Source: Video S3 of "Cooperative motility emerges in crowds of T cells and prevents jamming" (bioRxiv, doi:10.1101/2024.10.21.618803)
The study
The authors film activated primary mouse T cells moving in straight, fibronectin-coated PDMS microchannels (6 µm wide, 5 µm high, no added chemokine), and combine this with computer simulations to study how T cells move alone and when crowded.

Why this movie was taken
It is part of the baseline description of T cells not touching other cells. Two example cells are shown side by side, left and right. Cells come from Lifeact-GFP x nTnG mice, 4 days after αCD3/CD28 activation: F-actin is grey, the tdTomato-labelled nucleus blue. Top: the channel, with a black dot apparently marking the tracked cell. Bottom: the cell's directed instantaneous velocity (µm/min; sign gives direction), raw in grey and Kalman-smoothed in blue; the black dot apparently marks the current time. The full curve is drawn from the start. Grey band: smoothed speed below 5 µm/min, which the authors score as stopped. Widefield, one frame per 20 s, about 20 min. Scale bar 20 µm.

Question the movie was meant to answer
How do the speed and direction of individual T cells behave over time in a channel, and how do cells compare?

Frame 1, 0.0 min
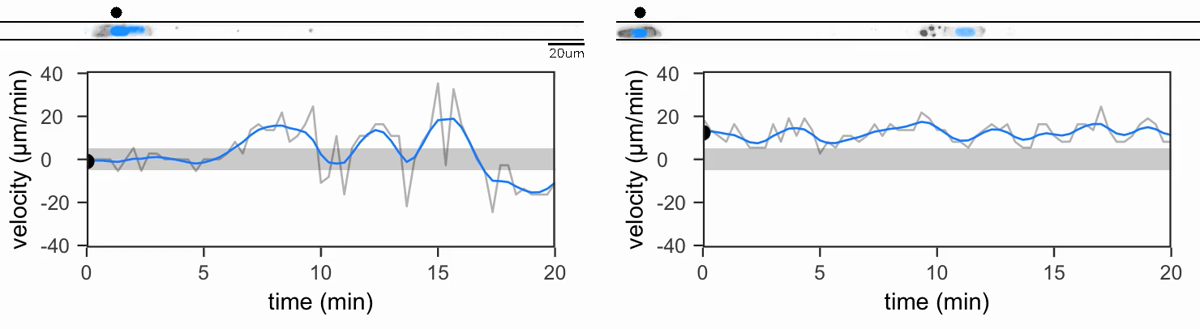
Activated T cells crawl without a chemical gradient by polarising themselves. In T cells generally, actin polymerises at the front and flows rearward, the flow couples to the walls through friction and integrins (on fibronectin most likely β1 integrins such as VLA-4, a known fibronectin receptor of T cells [PMC8593233]), and myosin II squeezes the rear and helps push the nucleus through. The 6 × 5 µm channel reduces steering to one axis, so a cell can only advance, stop or reverse. With no added chemokine and no neighbour touching, changes in velocity should mostly reflect how stable that internal polarity is, which is what these two cells will test.

At the start they are in different states. The left cell is paused: its smoothed velocity is about zero, inside the stop band, although it is stretched along the channel to roughly 33 µm, so an elongated shape alone does not mean it is moving. Its Lifeact signal is stronger on one side of the nucleus, but whether that marks a uropod or a protrusive end is not yet clear. The right cell is already migrating at about 12 µm/min, so it has a working front–rear axis. Another cell lies far ahead of it, well out of contact. The pre-drawn curves forecast an intermittent, reversing left cell and a persistent right one.

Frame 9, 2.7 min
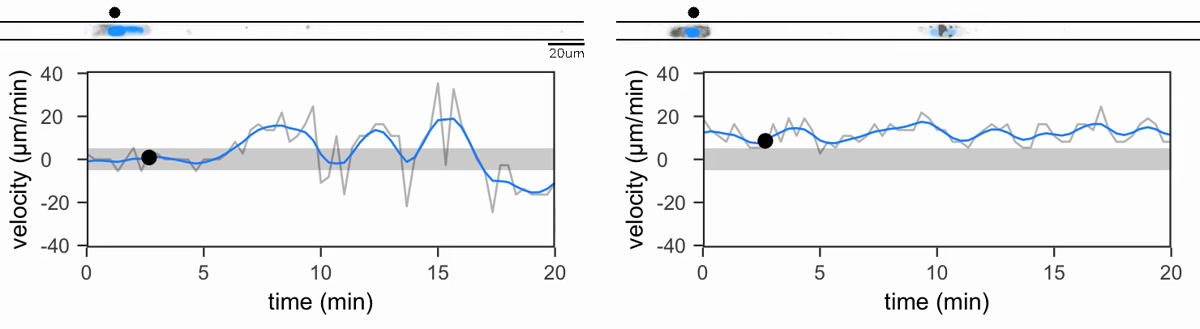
The two cells keep their starting states. The right cell holds one polarity: it carries its nucleus about 30 µm forward, roughly 11 µm/min, with Lifeact signal on both sides of it. Its smoothed speed dips to about 7–8 µm/min near 2.3 min and then begins to recover, without entering the stop band or reversing. The front–rear axis therefore survives a slowdown, perhaps a brief weakening of actin–wall coupling or rear contraction; the actin signal does not distinguish these.

The left cell stays elongated and makes no net progress; its raw flickers to about ±5 µm/min are under 2 µm per step. It is not inert, though. The Lifeact-rich end keeps changing shape and puts out a faint extension of a few micrometres near 2.0–2.3 min, then loses it, while the opposite end stays pale and smooth. That end may be a weak protrusive front rather than a settled rear, so competing ends or poor traction could both explain the pause.

The distant cell does reverse: its nucleus moves back about 15 µm and its leading edge about 13 µm, while its dark puncta stay in place and a faint end emerges behind them. The puncta are therefore probably debris or fragments outside the moving body. More than 110 µm still separates it from the right cell, so contact cannot explain the dip.

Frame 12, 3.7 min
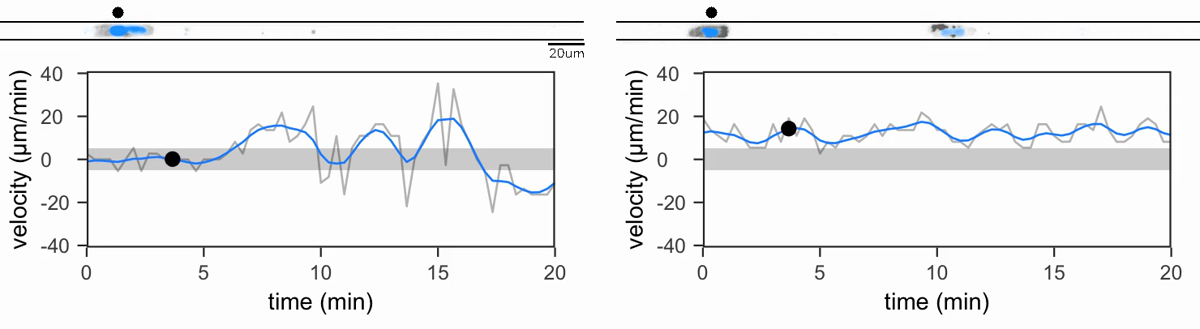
The right cell regains speed without changing direction. Its smoothed velocity climbs from about 8 to 14 µm/min and its nucleus advances roughly 10 µm, so the earlier dip was a fluctuation within one stable polarity. As it accelerates, its Lifeact signal becomes darker at the leading edge while the rear pales and shortens slightly behind the nucleus. That fits renewed actin assembly at the front with the rear being drawn in, perhaps by myosin II, but myosin is not labelled and one recovery cannot show which came first.

The left cell stays stopped, its smoothed velocity near zero. Its nucleus remains stretched, a broad part with a narrower extension away from the Lifeact-rich end. The nucleus is therefore deformed along the channel without net movement.

The distant cell turns again: its nucleus and both faint ends move forward about 5 µm past puncta that hardly shift. Its backward run thus lasted only about two minutes, so direction can flip and flip back in a cell that touches no neighbour.

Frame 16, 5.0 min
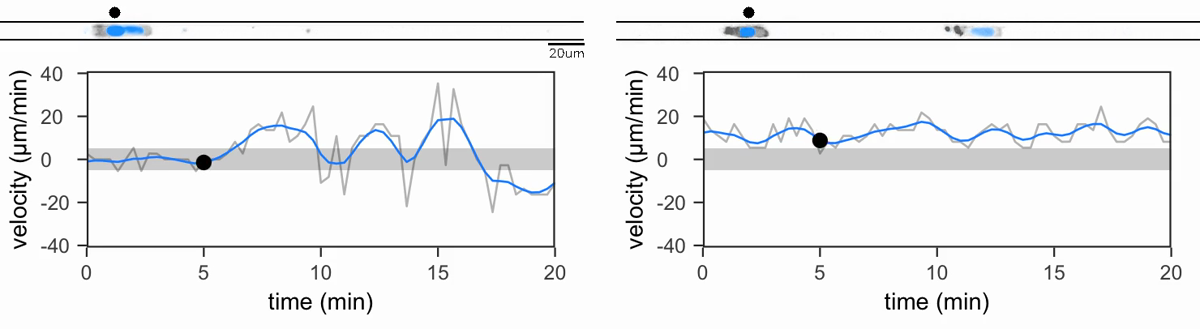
The right cell reaches a second speed peak and begins to slow without losing its polarity. Its nucleus advances about 20 µm, its steps quickening to about 18 µm/min at 4.7 min and then easing to about 12; the smoothed fall to 9 µm/min and the raw point inside the stop band look ahead to the next step. The cell lengthens by 2–3 µm while it is fastest, because the front outruns the rear, and stays long as it begins to slow. Meanwhile the Lifeact-rich rear tapers and darkens and a paler front spreads ahead of the nucleus. Protrusion probably runs ahead while the rear lags, so the front-dark pattern seen during acceleration was a passing state, not a fixed mark of the front.

The left cell remains stopped: its nucleus drifts back only 1–2 µm and stays stretched.

The distant cell advances away from the right cell, its nucleus leading, and the puncta now trail and move with it, so it probably drags them at its rear. Roughly 100 µm of empty channel remains between the cells, so contact cannot explain the slowdown.

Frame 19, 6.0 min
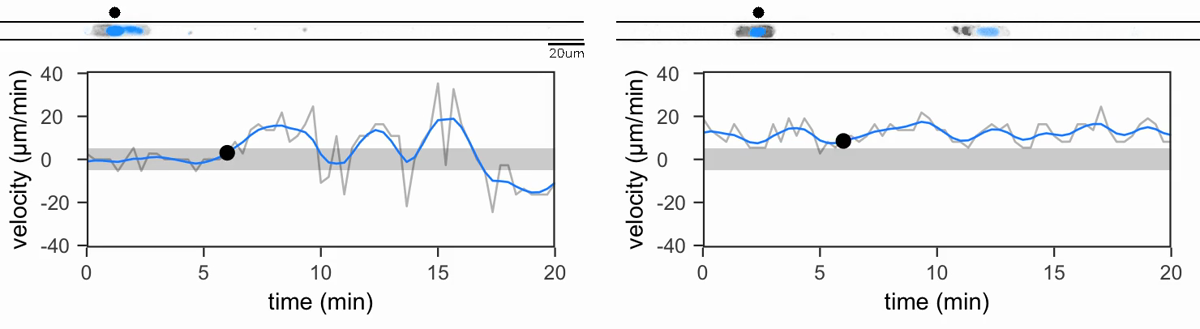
The right cell passes through the bottom of its second slowdown and starts to recover without losing polarity. Its smoothed velocity bottoms near 7.5 µm/min, then edges up to about 8.5, still outside the stop band. The rear advances further than the front, shortening the cell from roughly 24 to 21 µm while the nucleus moves about 6 µm. The stretch seen at 5.0 min is therefore relaxing, which supports the idea that the rear had lagged; rear contraction or release of rear adhesion could both do this. Meanwhile Lifeact darkens at the front until it matches the rear, which has not yet paled. Front actin thus rebuilds during the slow phase, before speed has returned, resembling part of the 3.7 min pattern; two cycles cannot show cause.

The left cell's smoothed velocity rises to about +3 µm/min, yet its body and stretched nucleus barely shift. Smoothing may be anticipating later steps, so this is not yet a clear restart.

The distant cell nearly stalls, drawing in its trailing puncta.

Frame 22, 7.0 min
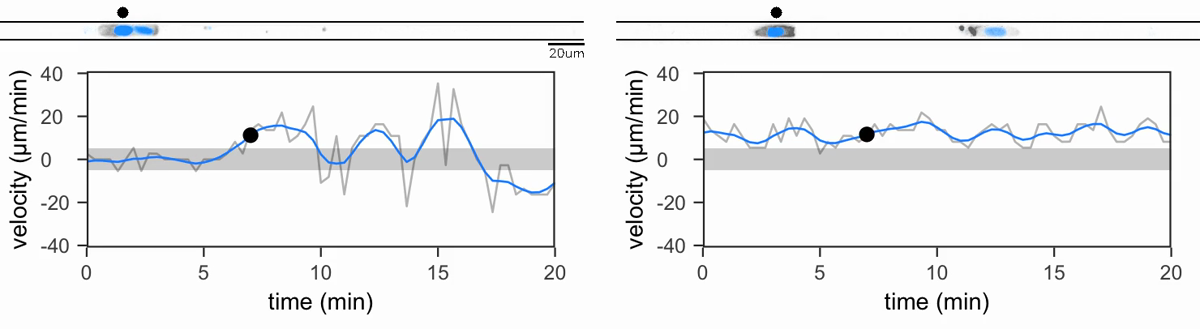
The left cell leaves its pause and begins to migrate. Its smoothed velocity rises out of the stop band near 6.3 min to about 11 µm/min, while both ends and the stretched nucleus advance 4–5 µm. It does not visibly lengthen first, so front and rear seem to engage together. The run starts toward the formerly Lifeact-poor end: as movement begins, Lifeact there darkens from 6.7 min until it matches the opposite end, which now trails. The pause therefore ends with new actin at the other end, probably a new front overcoming an unproductive opposing end, rather than the old asymmetry simply gaining traction; cause and consequence cannot be separated at 20 s per frame. No neighbour or added chemokine acts as a trigger. Small particles ahead jittered with little net drift during the pause and now move 6–11 µm forward; the cell may be displacing fluid, though flow starting at the same time could contribute.

The right cell speeds up from about 8.5 to 11.5 µm/min and travels roughly 10 µm at a nearly constant 21–22 µm length. Protrusion and retraction are now matched, and Lifeact stays stronger at the front while the rear tapers. The distant cell creeps forward again, still about 90 µm away.

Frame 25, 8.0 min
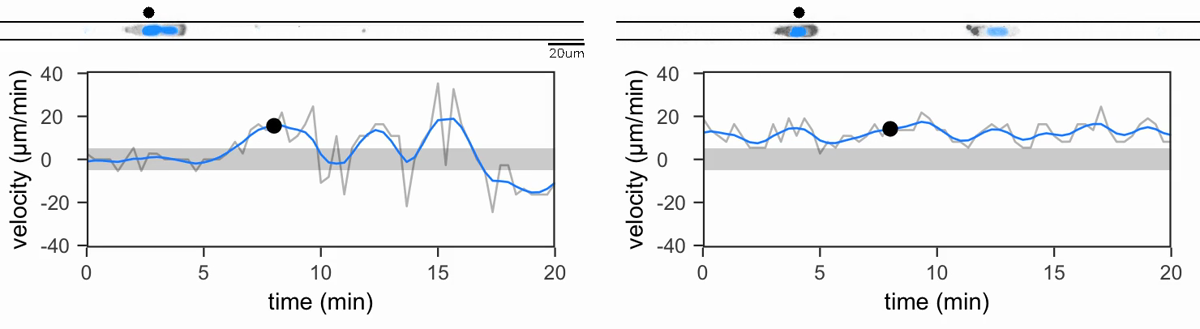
The left cell's restart becomes a sustained run. It travels about 15 µm at a nearly constant length of 33–34 µm while its smoothed velocity climbs from about 11 to 16 µm/min and begins to level off. Its polarity is also consolidating: Lifeact now darkens in a cap at the leading edge, the trailing end pales and tapers, and the two nuclear lobes draw closer together. Fresh actin assembly ahead and contraction pushing the rear lobe forward would explain this, so the earlier Lifeact-rich end no longer dominates.

The particles ahead move 22–27 µm, faster than the cell. A cell plugging the channel could drive them by piston action, since fluid runs fastest mid-channel, but flow assisting the cell remains possible.

The right cell accelerates to about 14 µm/min but lengthens slightly, with Lifeact dark at both ends. This weakens the proposed link between acceleration, rear paling and shortening. The distant cell draws in its trailing puncta around a stationary nucleus, still about 80 µm away.

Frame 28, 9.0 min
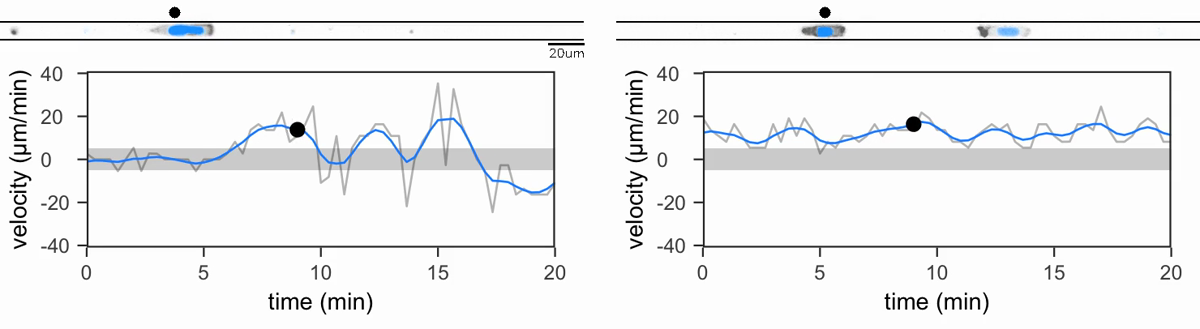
For this minute the two cells migrate alike: each carries its nucleus about 14 µm forward at near-constant length (left about 35 µm, right about 24 µm), so front advance and rear retraction stay matched. The left cell, once engaged, is therefore as fast as the right. So far they differ in how long the motile state lasts, not in the speed it can reach.

The left cell keeps its Lifeact front cap, pale tapered rear and two-lobed nucleus, although its smoothed velocity eases from about 16 to 14 µm/min; polarity has not visibly weakened. A dark particle or fragment now follows far behind at roughly 19 µm/min, and those ahead still outrun the cell. Piston-driven fluid would move on both sides, so this does not rule out background flow.

The right cell's smoothed rise to about 16 µm/min partly anticipates a later raw peak, as its actual steps are nearly even. Lifeact stays dark at its rear, again arguing against rear paling as a requirement for speed. The distant cell advances again, about 75 µm ahead.

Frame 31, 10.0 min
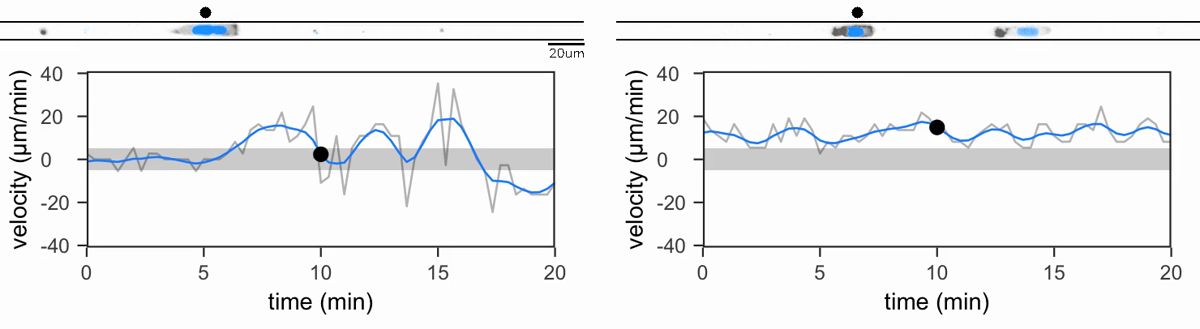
The left cell is still running, even though its smoothed velocity falls from about 14 to 2-3 µm/min, inside the stop band. Its front, rear and nucleus all advance about 13-14 µm in even steps at a constant length of about 36 µm, with Lifeact still capping the front. The cell's motile machinery has therefore not visibly stopped. Smoothing probably anticipates the negative raw steps ahead. The last raw step, about 25 µm/min, also exceeds any body movement, because the tracked point shifts from the rear lobe toward the middle of the two-lobed nucleus. A deformable nucleus can thus add apparent speed changes, and the coming reversals need checking against both cell ends.

The right cell's peak is real: its compact nucleus advances about 17 µm, fastest after 9.3 min, with both ends keeping pace and Lifeact still dark at the rear. Polarity holds as it gains on the distant cell, now about 70 µm ahead, which advances only about 10 µm.

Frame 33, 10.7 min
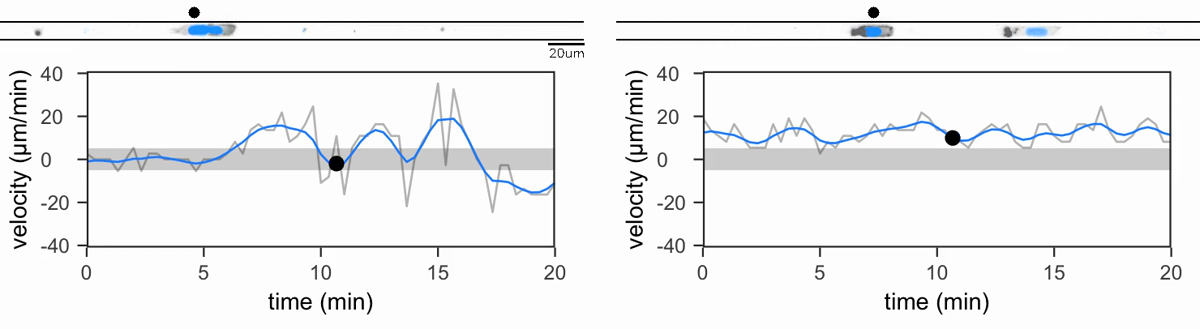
The left cell's forward run breaks off with a brief backward shift, but it does not visibly repolarise. It first advances only about 1–1.5 µm, so the raw −11 µm/min step is not a reversal: the tracked point returns to the rear nuclear lobe. In that stalled frame the Lifeact cap at the leading edge fades to a pale, diffuse zone. The next step is a real slip, with the front and nucleus moving back about 3 µm and the tapered rear about 1 µm. Lifeact then partly darkens again at the same end and the rear stays tapered, arguing against a newly built opposite front. Front actin assembly may thus have faltered just before the cell lost ground. Particles on both sides reverse with the cell and move farther, about 4–7 µm; fluid flow pushing a weakly anchored cell, slipping adhesion, or a retreating cell acting as a piston could all fit.

The right cell keeps its polarity, advancing about 10 µm in nearly even steps at about 24 µm length. Its smoothed drop from 15 to 10 µm/min partly anticipates slower steps. The distant cell advances about 5 µm, leaving roughly 60 µm between them.

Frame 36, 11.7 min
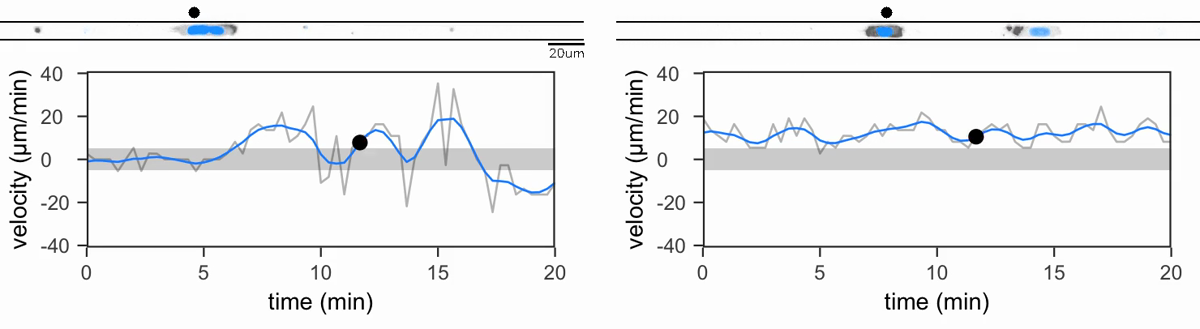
The left cell has stalled, but it keeps its polarity. Its ends and both nuclear lobes stay within about 1 µm and its rear stays tapered, while Lifeact at the front wavers: it is again diffuse at 11.4 min and then sharpens into a cap at 11.7, before the body has moved. The traced velocity is therefore misleading again: its −16 µm/min raw step is the tracked point hopping between lobes, and the smoothed rise to about +8 µm/min anticipates later steps. Probably front actin assembly, and with it traction, falters and is rebuilt at the same end. Particles ahead and behind move apart by a few micrometres, no more than the jitter seen while the cell was paused, so they do not decide whether flow caused the 10.7 min slip.

The right cell slows without stopping, its nucleus covering about 6–7 µm, with the slowest step (about 5 µm/min) last. The rear outpaces the front, shortening the cell from about 23 to 20 µm while Lifeact darkens toward the front. This repeats the 6.0 min trough, supporting a cycle in which the rear catches up as speed dips. The distant cell nearly stalls, still more than 50 µm ahead, so contact is not the cause.

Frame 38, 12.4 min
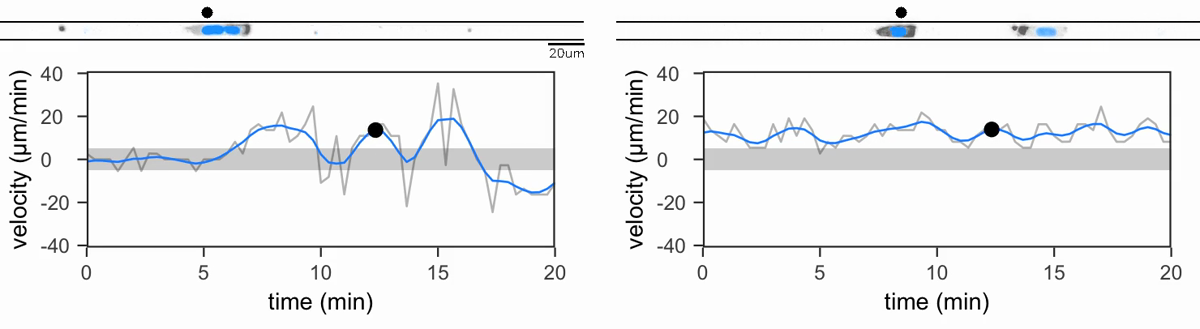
The left cell resumes its run in the old direction without repolarising. Its front, rear and both nuclear lobes advance together by about 7-9 µm in 40 s, at a nearly constant length of about 35 µm. This time the tracked speed, about 11 µm/min, matches the body. Lifeact sharpens further into a crescent at the leading edge while the rear stays pale and tapered. That supports the 11.7 min reading: the front-rear axis outlasted the stall, and the front cap was rebuilt at the same end just before the cell moved. Unlike the restart at 7.0 min, the weaker actin was already at the trailing end, so only the front needed renewing.

Particles on both sides move forward again, mostly slowly and then faster, while the cell advances steadily. The cell is therefore not simply being carried by the fluid, though some assistance from flow remains possible.

The right cell recovers from its third trough, its steps rising from about 11 to 13 µm/min. Its front and rear advance almost equally, so its length hardly changes, while Lifeact is darkest at the front and the rear tapers. Renewed front assembly could drive this recovery, but it is not visible as lengthening. The distant cell creeps forward, still more than 50 µm ahead.

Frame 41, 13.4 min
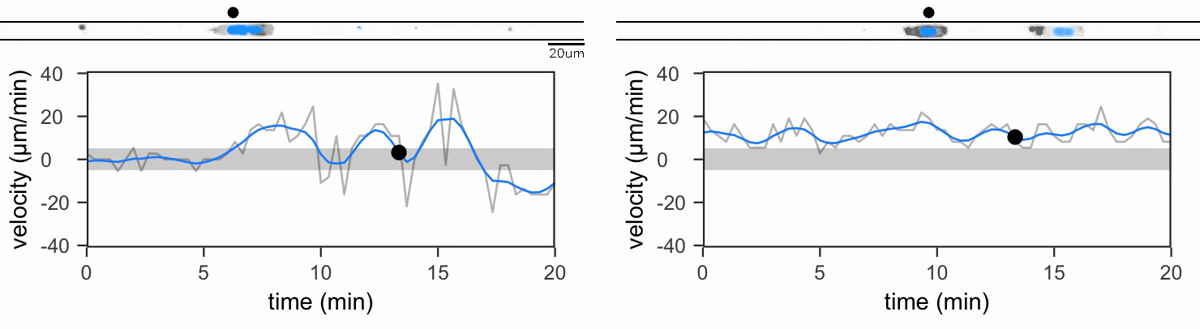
Both cells are still running, with front and rear coupled, although the smoothed curves suggest they are slowing. The left cell's ends and nucleus advance about 13 µm at a nearly constant length of 35 µm. Only the last nuclear step is clearly slower, so the smoothed drop into the stop band is not yet a stop and largely anticipates the negative step ahead. Meanwhile, the nuclear lobes draw together by about 2 µm, and in the last frame the crisp Lifeact crescent becomes a paler, more diffuse front while the cell still advances. The front also paled before the 10.7 min slip, so front actin assembly may be weakening before a pause. The trailing particle halts beside immobile residue in the channel while the cell and the particles ahead continue, so it has probably snagged and says little about flow.

The right cell travels about 16 µm and lengthens by almost 2 µm, with Lifeact strong at both ends; protrusion slightly outpaces rear retraction. The distant cell advances about 9 µm, leaving roughly 45 µm between them.

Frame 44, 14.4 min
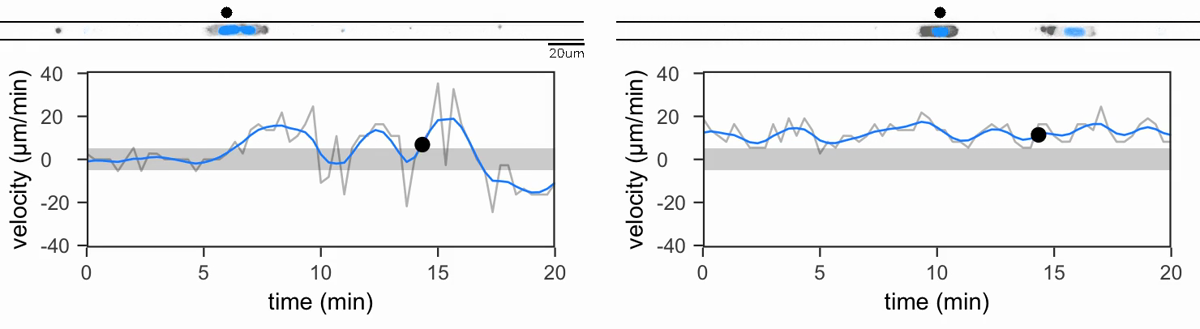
The left cell's second run ends in another backward slip, without visible repolarisation. Both ends drift back about 2–3 µm and the nucleus about 4 µm, while the rear remains tapered. Lifeact at the front, diffuse since 13.4 min, gathers again into a dark cap at the same end by 14.4, while the cell is still drifting back. Front weakening therefore preceded the loss of ground, and front actin is rebuilt before any forward movement, as in the previous stall. The raw −22 µm/min step mostly reflects the tracked point hopping to the rear lobe as the nuclear lobes separate, and the smoothed rise to +7 anticipates later movement. Particles on both sides also move back, about 3–13 µm, as at 10.7 min. The trailing one travels too far to be explained easily by the cell acting as a piston, so backward flow against a weakly anchored cell becomes plausible again.

The right cell slows but never reverses. Its nucleus advances about 6 µm while its rear outpaces its front, shortening it from about 24 to 21–22 µm. This third rear catch-up during a slowdown strengthens that pattern. The distant cell keeps pace, about 45 µm ahead, so contact is not the cause.

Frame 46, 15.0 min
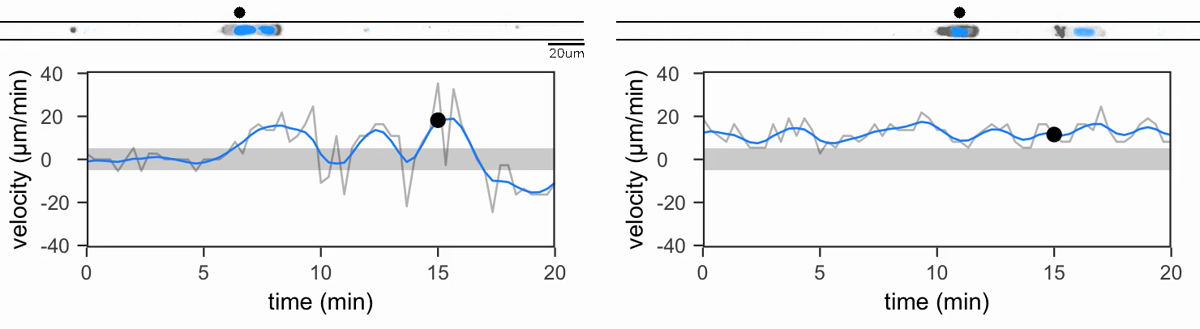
The left cell re-engages in its old direction for a third run, behind a front cap rebuilt at its original end. Both ends advance about 8 µm at a constant length of about 34 µm, slowly at first (about 8 µm/min), then at about 15 µm/min, as the Lifeact crescent darkens further at the front and the rear stays paler. This repeats the 12.4 min restart and supports intermittent front assembly and traction on a lasting front–rear axis. The leading nuclear lobe moves 2–3 µm further than the rear lobe, so the nucleus stretches as the run begins. The 35 µm/min raw peak belongs to the next step, not to this one.

Particles on both sides also move forward, about 8–13 µm, and most speed up with the cell. Piston action or assisting flow remains possible.

The right cell recovers from its slowdown: its nucleus covers about 11 µm at roughly 16 µm/min, faster than the smoothed 12. Its front gains on its rear first, lengthening it from about 22 to 23–24 µm, then the rear keeps pace or catches up slightly. This suggests that protrusion leads this recovery. The distant cell draws its Lifeact puncta toward its nucleus, still about 40 µm ahead.

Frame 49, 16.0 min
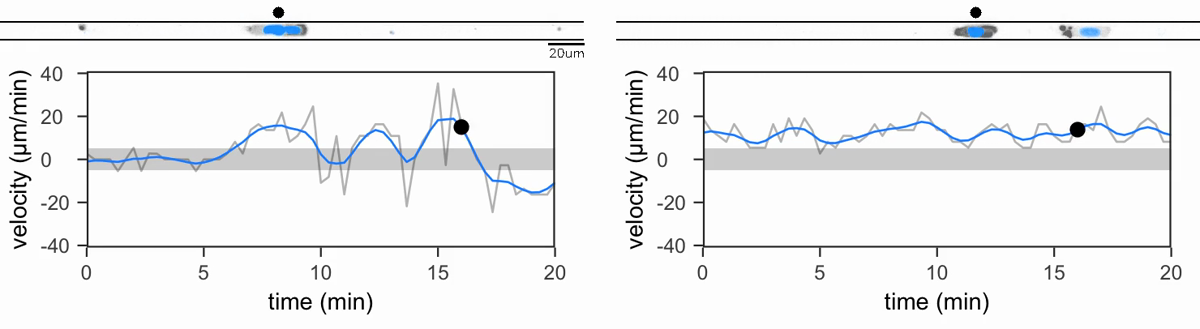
The left cell holds its third run with front and rear tightly coupled, and its apparent burst is not a real one. Both ends advance about 14 µm in nearly even steps at a constant length of 32–33 µm, with Lifeact still capping the front. The raw sequence of +35, −3 and +33 µm/min comes from the tracked point hopping between the rear nuclear lobe and mid-nucleus. The smoothed peak near 19 µm/min is therefore inflated, and this run resembles the earlier ones in speed. The rear lobe closes up by about 2 µm, so the nuclear stretch at run onset relaxes, probably as rear contraction pushes that lobe forward. Those particles ahead move 14–26 µm, about as before relative to the cell. The trailing particle halts after one step at exactly the place where it halted at 13.4 min, against immobile residue, so it has snagged there and does not argue against flow.

The right cell slows mildly to 8–9 µm/min without losing polarity. Its smoothed rise to about 14 anticipates faster steps. Lifeact stays strong at both ends, and length holds near 23 µm, so not every slowdown includes rear catch-up. The distant cell creeps, narrowing the gap to about 33 µm, still without contact.

